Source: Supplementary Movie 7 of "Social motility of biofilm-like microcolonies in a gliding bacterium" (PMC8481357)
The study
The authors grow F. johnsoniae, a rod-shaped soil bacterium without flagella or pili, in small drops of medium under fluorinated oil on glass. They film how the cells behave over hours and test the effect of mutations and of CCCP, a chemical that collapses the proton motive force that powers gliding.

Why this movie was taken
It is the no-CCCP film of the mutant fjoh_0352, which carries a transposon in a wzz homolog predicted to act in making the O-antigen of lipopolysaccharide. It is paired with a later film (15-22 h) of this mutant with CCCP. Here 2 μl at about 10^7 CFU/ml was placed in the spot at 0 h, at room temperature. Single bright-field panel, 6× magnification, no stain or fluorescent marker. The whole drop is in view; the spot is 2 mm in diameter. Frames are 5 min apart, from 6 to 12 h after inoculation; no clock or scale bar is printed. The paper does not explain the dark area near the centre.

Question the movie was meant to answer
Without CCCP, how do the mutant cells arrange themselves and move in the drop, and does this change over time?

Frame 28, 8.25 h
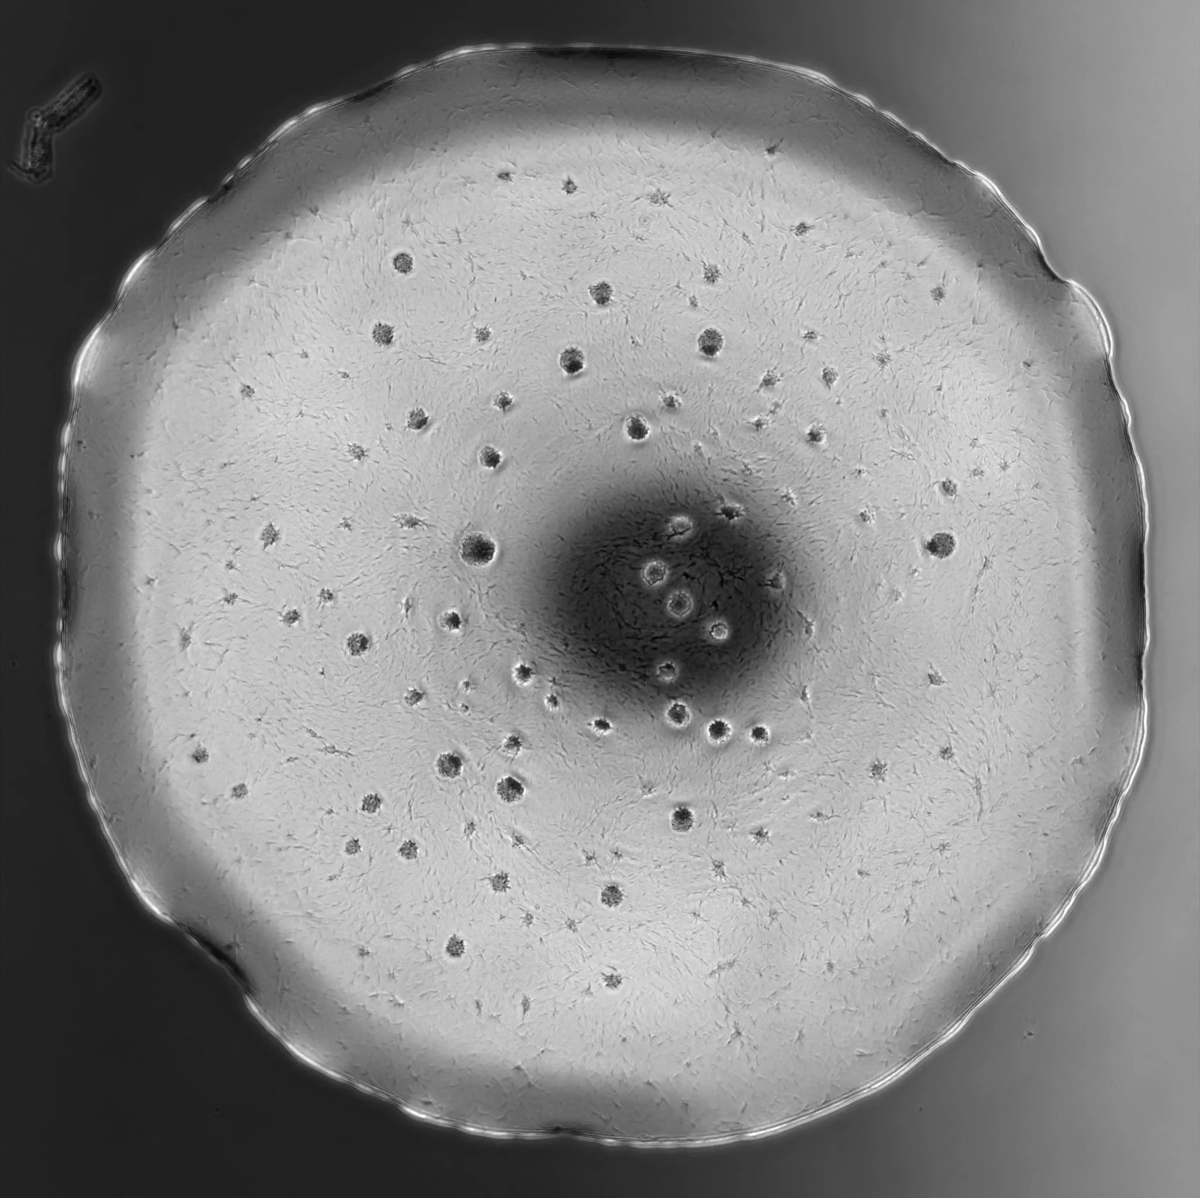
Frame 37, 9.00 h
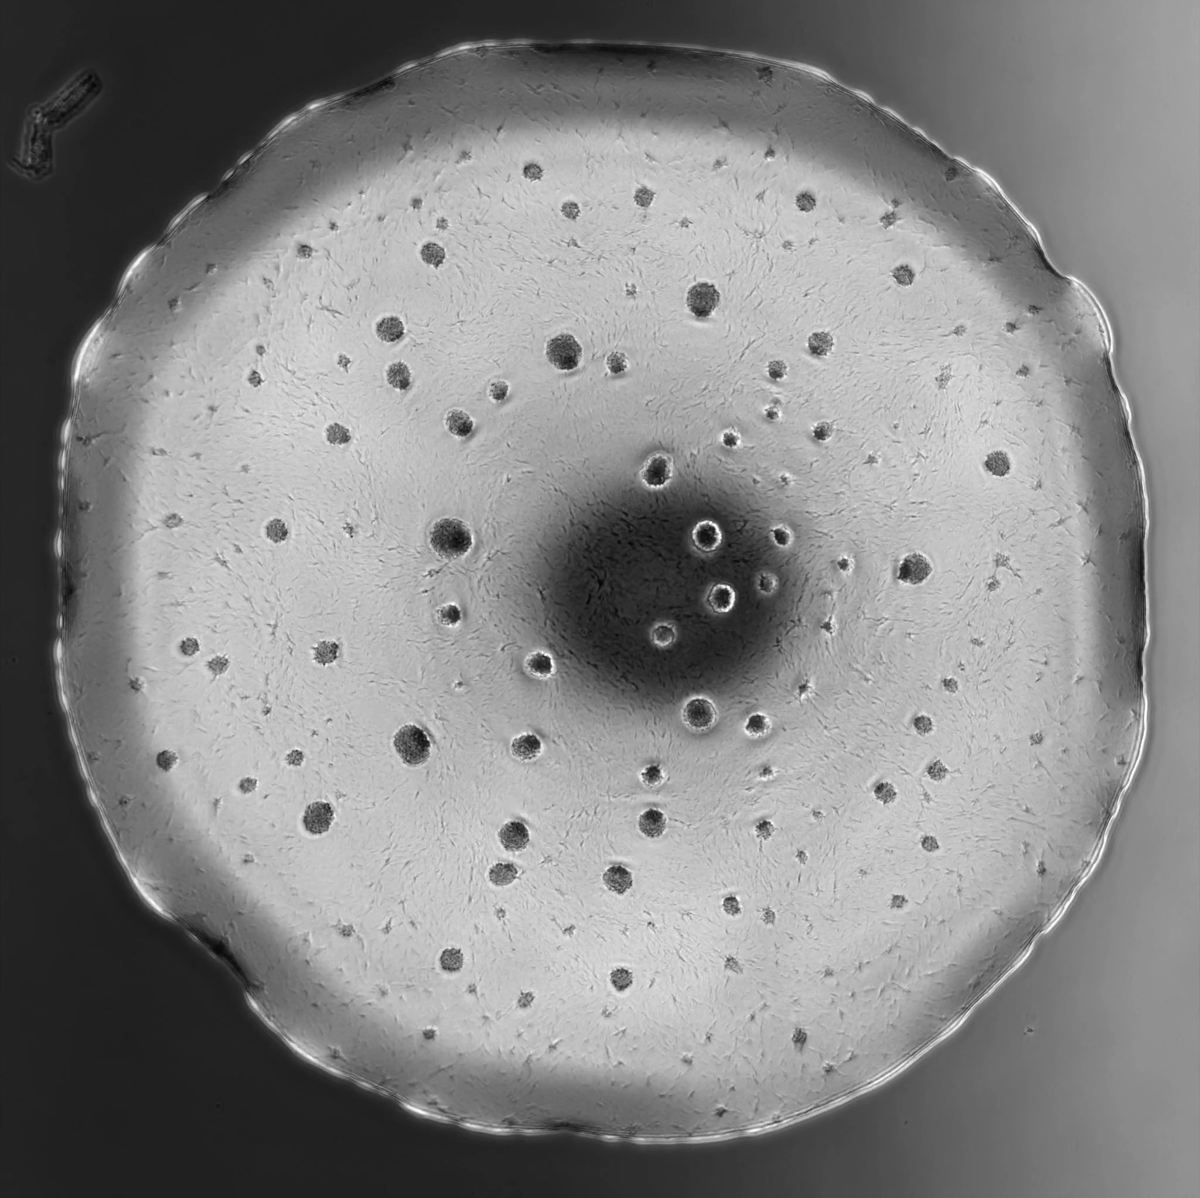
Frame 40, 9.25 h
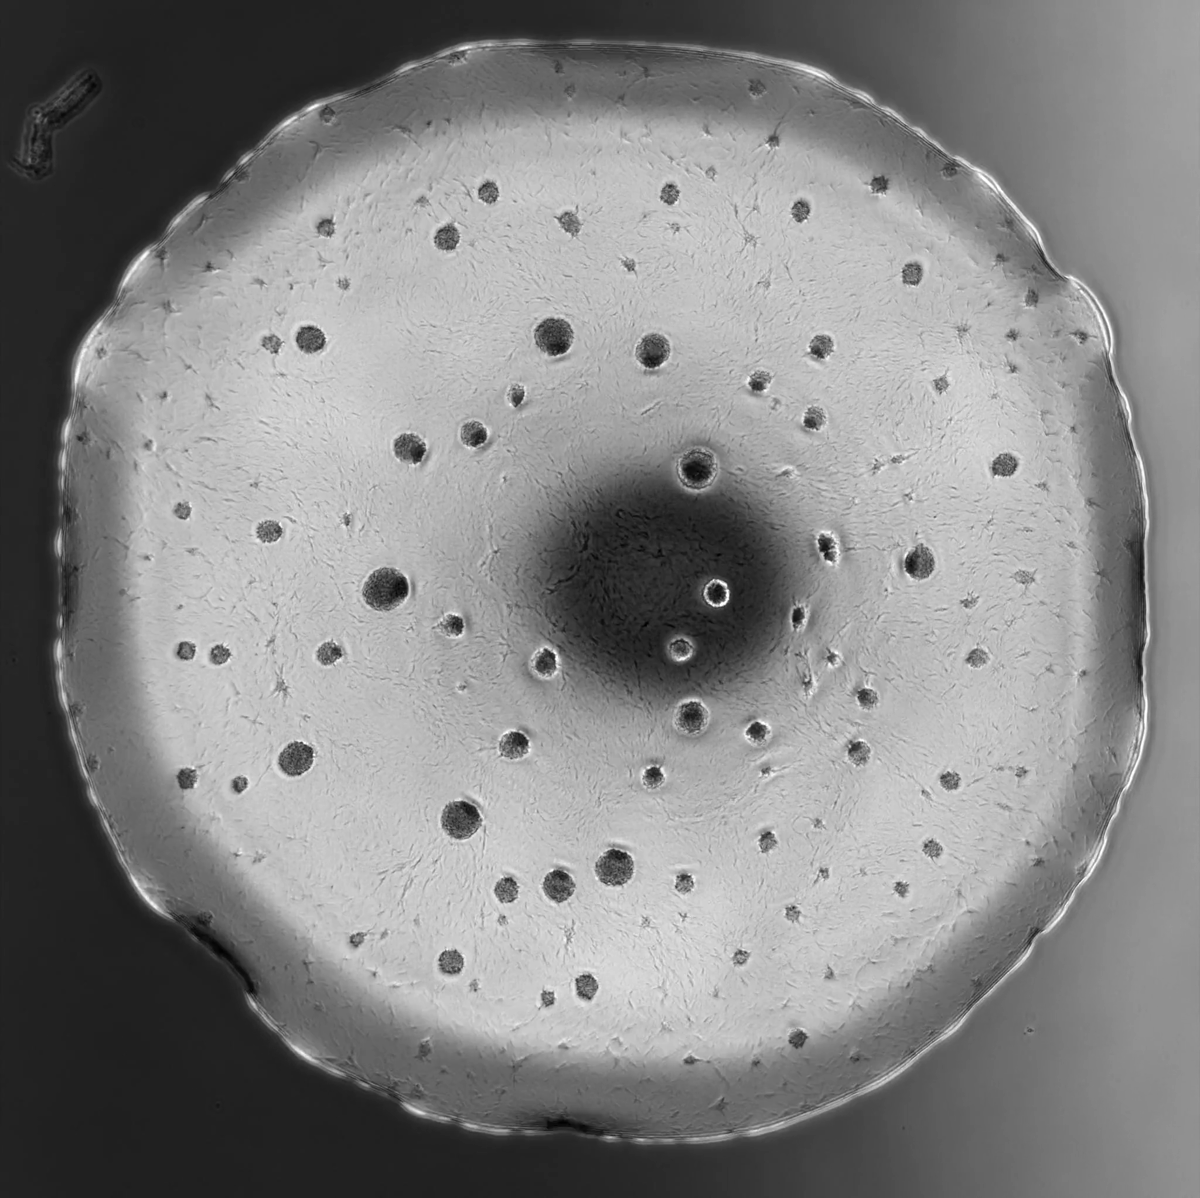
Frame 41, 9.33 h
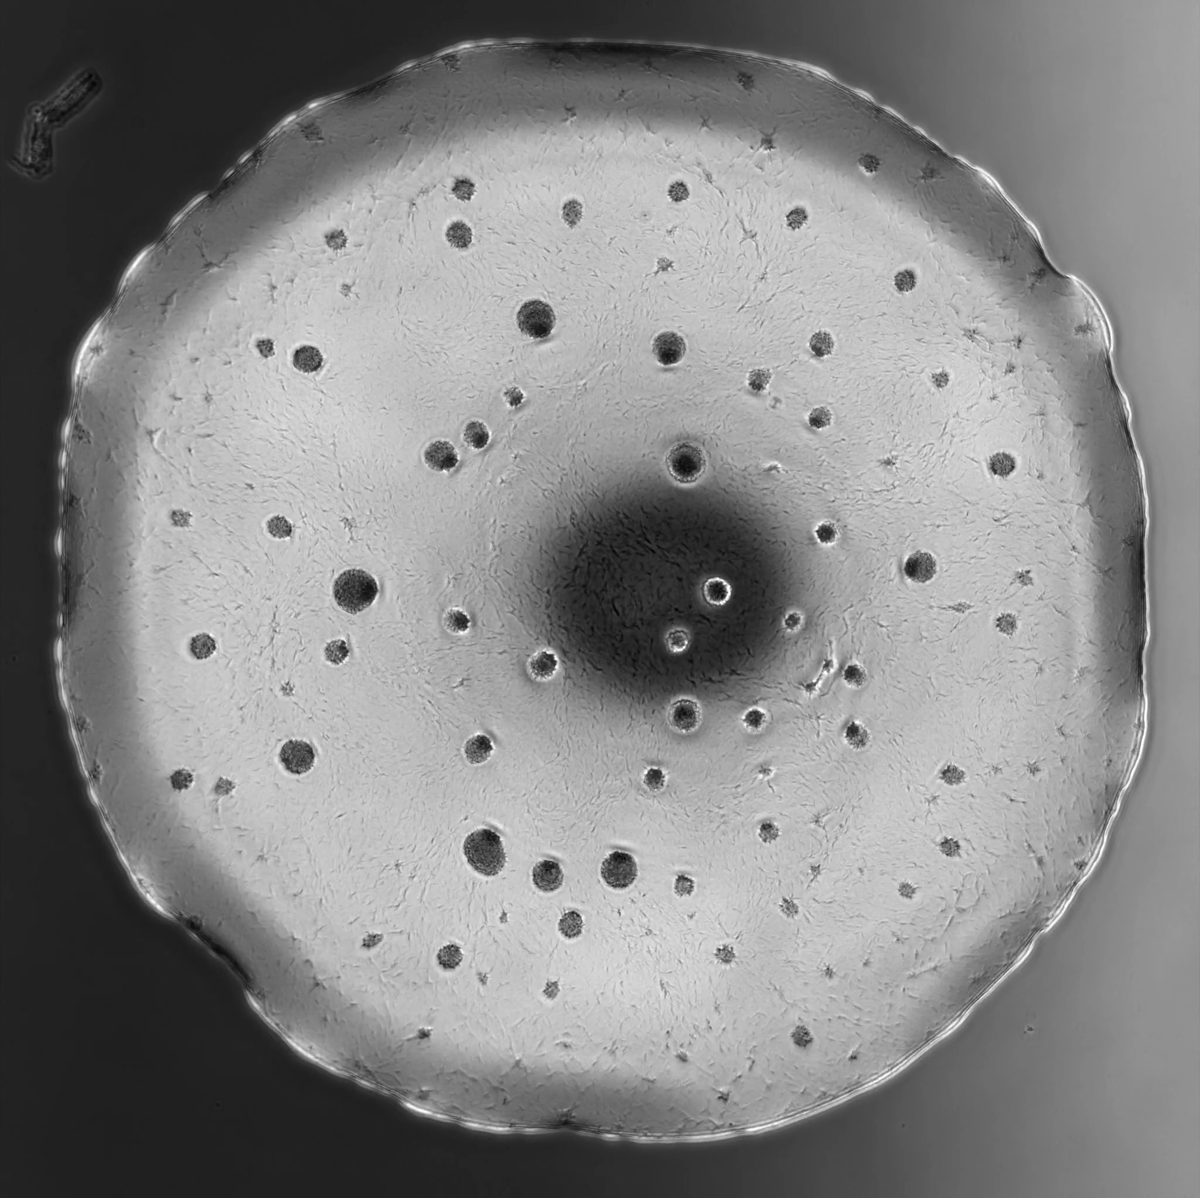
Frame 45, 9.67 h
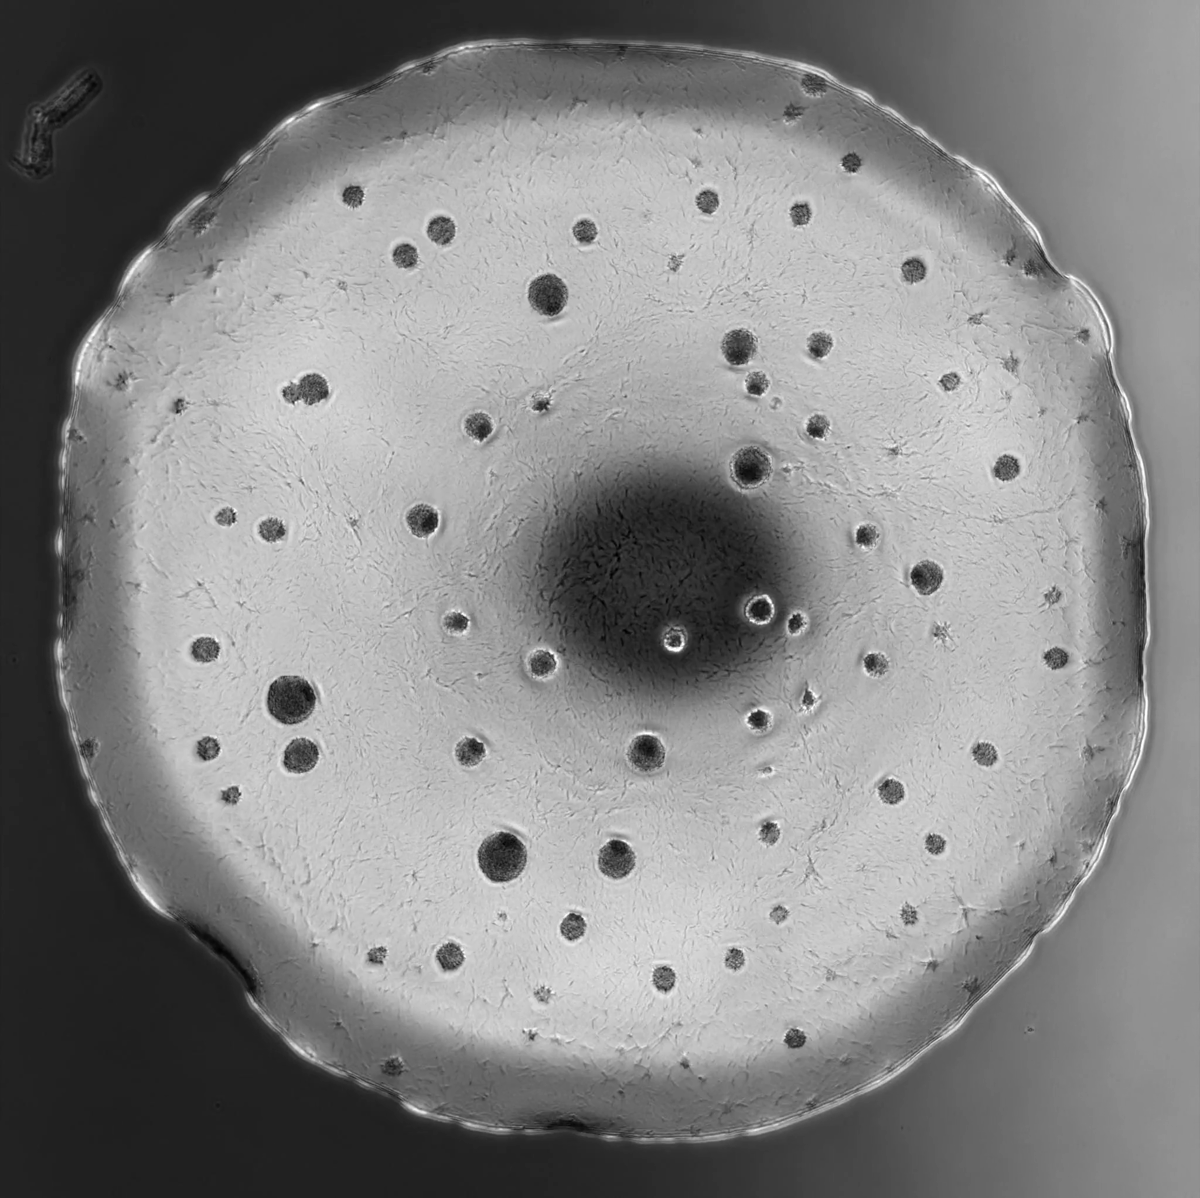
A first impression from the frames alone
Whole microcolonies travel as units in independent directions, pausing and reversing. Seen: compact balls shift by about a diameter or more per 5 min while near neighbours barely move or go the opposite way. The largest early body left of the centre runs about 145 µm outward (8.25-8.50 h), returns most of the way by 9.00 h, then goes out again by 9.25 h. Known: F. johnsoniae has no flagella or pili, and single cells glide by a proton-driven motor. Inference: a ball of many cells moves and reverses because basal cells pull against one another and the winning side changes. The wzz-homolog mutant retains this behaviour. Passive drift should move neighbours together.

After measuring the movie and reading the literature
Bacterial balls wander independently across glass
Balls made of many gliding bacteria each wander across the glass on their own, with stops and changes of direction, which is the main result the source paper already reports.

What is seen: in this drop of the O-antigen mutant, compact balls of bacteria travel as units, stop, and change direction independently of nearby balls. I tracked 66 colonies over 35 µm wide after removing a slow stage drift. The typical 5-min step is 10 µm; one in ten exceeds 38 µm, and only 5.5% exceed a diameter. The reader's body goes about 147 µm outward, comes 95 µm back and goes 151 µm out again, absorbing a small neighbour on the way. In 293 pairs closer than 200 µm, directions are unrelated (mean cosine -0.003 ± 0.040), so shared flow or stage movement is not the main cause.

'Reversing' needs softening. Turns sharper than 135° make up 30% of 416 pairs of moving steps, against 25% by chance. The mean cosine is near zero, while the weighting by displacement gives a small positive value (0.11). A two-way switch is not established.

What is untested is the cause. No beads, mid-film CCCP or motor-only mutant are available. Motion is lower with CCCP: the mutant steps a median 4.4 µm against 8.3 at 15-18 h, and 0.8 against 3.6 at 18-22 h, in one drop each; wild type with CCCP steps 0.4-0.6 µm. CCCP is not specific to gliding, and the mutant is only partly stopped. Nor does the mutant merely retain the behaviour: wild type moves less (3.1 µm), as the paper's 'hyper-motile' says.

The best explanation is a fluctuating net push from each colony's own basal cells. A tug-of-war is one form of this, compatible with the movie but not visible in it. Towing by the surrounding layer of gliding cells is not excluded.

None of this is new. The paper is about these moving colonies: it plots tracks and speeds, tests CCCP, calls the direction apparently random, and models propulsion as the uncancelled part of base-cell forces. A reviewer called it active random motion. Gonococcal microcolonies are the closest relative, but lose mobility as they grow.

One weak lead remains. In Movie 4, colonies over 100 µm (18 tracks) keep their heading across 5 min (cosine 0.42), smaller ones hardly, without a shared flow. It rests on one drop, was found after looking, is mixed with age, and Movie 7 has too few such colonies to confirm it.

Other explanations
Convection, drop deformation or stage drift: not the main cause in Movie 7 (neighbour cosine about 0; drift small and subtracted). <3%.
Thermal motion: very unlikely (size trend; 0.4-0.6 µm floor in Movie 6). <3%.
Adhesion and release driven by Brownian motion (Reviewer 1): poor fit to the speed of 50-100 µm bodies, not directly tested. About 5%.
Centroid jumps from merging: part of the named run; steps with area change >15% were filtered out and large steps remain. Minor.
Pulling by neighbours: no clear bias toward the nearest detected body (Movie 7 cosines -0.17 ± 0.08, 0.04, 0.02, 0.17 ± 0.11 by distance; Movie 4 has 0.059 ± 0.030 at 150-250 µm). Attraction over a few µm is untested.
Pushing or towing by the surrounding layer of single cells: could look independent and also needs gliding; untested, not excluded. About 12%.
Wrong links: 99% of steps have a nearest neighbour farther than twice the step; detection is limited to round, dark bodies.

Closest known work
PMC8481357 (source, opened): same movie, same phenomenon, active net force from base cells. What is left is only the neighbour-correlation and turning-angle numbers, which support its statement of random direction.
PMC4565587 (opened, passages): N. gonorrhoeae microcolonies move and merge, driven by pili; mobility vanishes with size, whereas here it barely falls.
PMC8132470 (not opened): model of pili-driven gonococcal aggregates.
PMC10936215, PMC7918930 (not opened): F. johnsoniae surface colonisation and spreading films, by their abstracts.

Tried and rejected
First tracking run gave no output, apparently too slow; background filter made coarser and rerun. Phase correlation on a rim patch missed the drift; replaced by whole-rim correlation. Tested and not found: neighbour alignment, general bias toward the nearest body, a firmly established back-and-forth reversal, radial or swirling flow of large colonies in Movie 4. A neighbour cosine of 0.78 in Movie 4 at 18-22 h rests on 4 pairs and was not used. MSD rises faster than linearly (555 µm² at 5 min, 11,278 at 60 min); it is not merge-filtered, so not used, but it does speak against a pure memoryless walk.

